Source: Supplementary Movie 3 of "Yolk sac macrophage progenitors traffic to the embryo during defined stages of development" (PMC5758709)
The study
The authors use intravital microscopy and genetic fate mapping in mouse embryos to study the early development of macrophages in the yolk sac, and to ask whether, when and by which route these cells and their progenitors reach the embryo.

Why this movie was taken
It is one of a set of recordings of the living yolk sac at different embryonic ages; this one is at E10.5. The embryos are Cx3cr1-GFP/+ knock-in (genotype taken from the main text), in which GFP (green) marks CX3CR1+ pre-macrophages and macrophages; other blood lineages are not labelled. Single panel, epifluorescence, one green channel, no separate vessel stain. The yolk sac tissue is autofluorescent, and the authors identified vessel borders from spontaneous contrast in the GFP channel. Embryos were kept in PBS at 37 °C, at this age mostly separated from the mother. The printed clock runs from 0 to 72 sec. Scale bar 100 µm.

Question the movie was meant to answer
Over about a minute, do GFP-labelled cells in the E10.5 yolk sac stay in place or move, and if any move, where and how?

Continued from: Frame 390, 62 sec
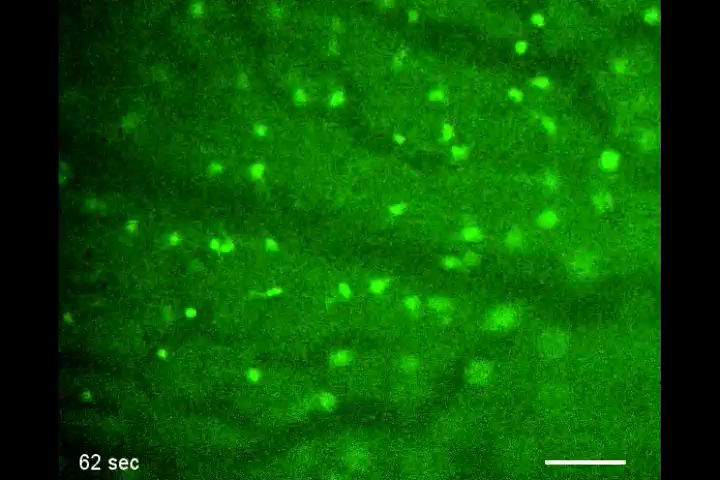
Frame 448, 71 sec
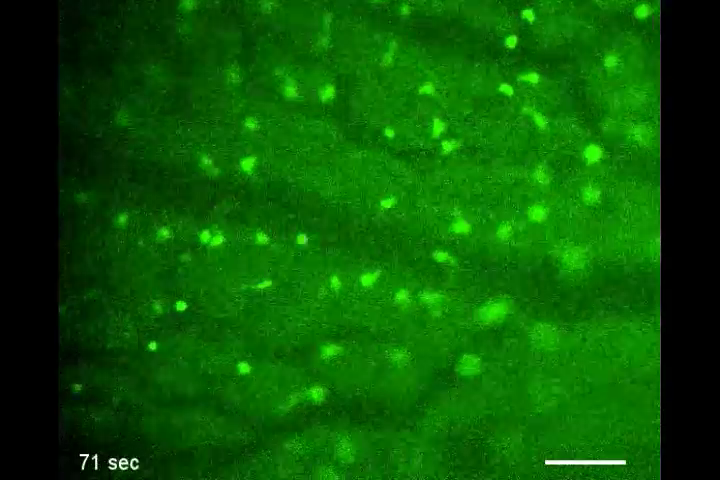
Blood flow keeps delivering single labelled cells to the same vessel as the recording nears its end. The third cell of the last series has moved past the elongated wall cell by 63 sec, just after a new round cell enters upstream at about 62 sec. This one keeps to the vessel's edge. It covers roughly 375 µm relative to the wall between 64 and 68 sec, speeding up from about 60 to 105 µm per second and passing the elongated cell before it dims. It averages under 90 µm per second, slower than the mid-band cells just before it, as the earlier edge-hugging cells were. Position across the lumen therefore explains much of the spread in speed, with pulsatile flow adding to it. Another cell follows about 5–6 seconds later, again near the edge, advancing near 85 µm per second.

The wall cells share a shift of about 14 µm and keep their spacing, and the tailed cell shows its tail again, so its shortening at 53 sec was not retraction. In the side channel, the large round cell creeps about 6 µm relative to neighbours in the last few seconds. Flanking wall cells do not share this, so slow slipping within the channel suits it better than tissue deformation; crawling is not established.

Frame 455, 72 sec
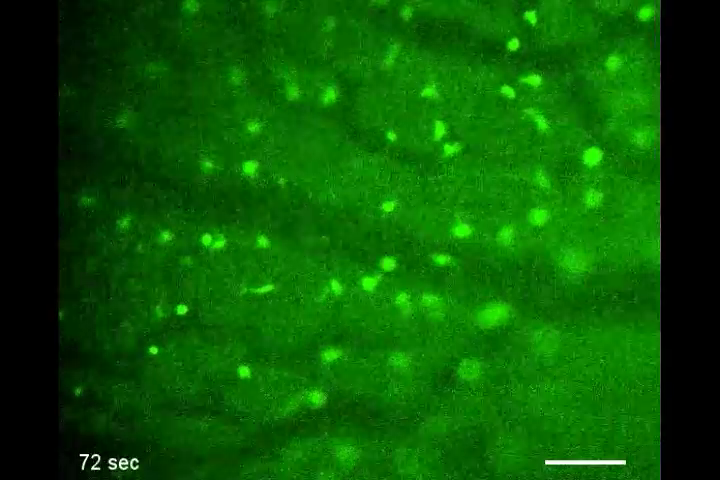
Blood flow carries the last labelled arrival down the same vessel as the recording ends. Relative to the wall, this round, process-free cell advances about 110 µm in roughly a second, a pace close to its predecessors', and stops short of the elongated wall cell they passed. Its approach gives no sign of capture by the vessel wall.

Meanwhile the wall shifts to and fro by roughly 12 µm and nearly returns, while its cells keep their spacing and the tailed cell keeps its tail. The two cells lodged in the side channel stay there, and the large one's slight creep does not clearly continue.

Over 72 seconds, then, most Cx3cr1-GFP cells stay in the wall while a minority travel intermittently, one way along the main vessel, at blood-flow speeds. Two of the travellers turned into a side branch and all but stopped there. That shows pre-macrophages or macrophages circulating at E10.5, and that a circulating cell can come to rest in the yolk sac. It does not show where they entered the blood, whether this vessel leads to the embryo, or whether the stopped cells adhere or settle. Slow crawling could also escape so short a recording.

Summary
The E10.5 yolk sac wall holds Cx3cr1-GFP pre-macrophages and macrophages, and its circulation carries similarly labelled cells past them. Throughout 0–72 sec, several dozen cells kept their spacing while the wall jolted about once a second and drifted. Some were spread, including a cell with a tail and an elongated cell over or in the dark band, so they are probably settled macrophages.

About twenty round, process-free cells crossed along this band, probably a perfused vessel, in one shared direction. Traffic came at 0–10, 15–24 and 24–41 sec. No bright traveller was evident from about 41 to 53 sec, then single cells resumed to the end. Most moved at roughly 85–180 µm per second, the first three faster, far beyond crawling. Mid-band cells outran those at the edge, as expected of flow in a tube, and mid-band speed fell by about a third between 27 and 54 sec. Advances varied in step with the jolts, so flow is probably pulsatile.

From about 21 sec, two cells turned out of the band along a narrower dark channel, one behind the other, and stopped there at about 31 and 35 sec. Both stayed to the end, creeping roughly 13–18 µm.

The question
Both occur: most GFP-positive cells stay in place, and a minority move through the yolk sac in blood flow. The 0, 44 and 72 sec frames show the stable wall cells. The runs at 0–10, 16–24, 25–41, 53–62 and 62–72 sec show one-way transport along a single main vessel; the 21–35 sec run shows two cells leaving it and stopping.

The movie answers clearly whether cells move, in what direction and at what pace. It answers where and how only partly, because plasma and endothelium are unlabelled. It does not show where cells entered the blood, whether they reach the embryo, or how mature they are. About a minute is too short to exclude slow crawling.

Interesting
1. Circulating cells can stop. Two cells were followed from the main stream into a side channel, places empty before 21 sec, and stayed about 41 and 37 seconds. Their arrival by flow is fairly sure. Whether they adhere, are trapped at a narrowing or sit in near-stagnant blood is not: both creep relative to wall cells on either side. Confocal imaging with an endothelial label, a plasma tracer and adhesion blockade would separate these.

2. Labelled cells travel in clusters separated by a lull of about 12 seconds, although the wall kept jolting through most of it. That favours a patchy supply over stopped flow. Precursors might detach in groups upstream. The pattern is fairly sure, the cause unknown. Labelling plasma or red cells would separate supply from flow, and longer recordings would show whether clustering exceeds chance.

3. The jolts slow from about 1.0 to 0.85 per second while mid-band cells also slow, as if the embryo's heart were tiring outside the mother. Confidence is low to moderate: images come only every 0.4 second, so a faster beat could appear slowed. Faster imaging with simultaneous heart-rate recording would test it, and would show how much of the measured speed belongs to the preparation.

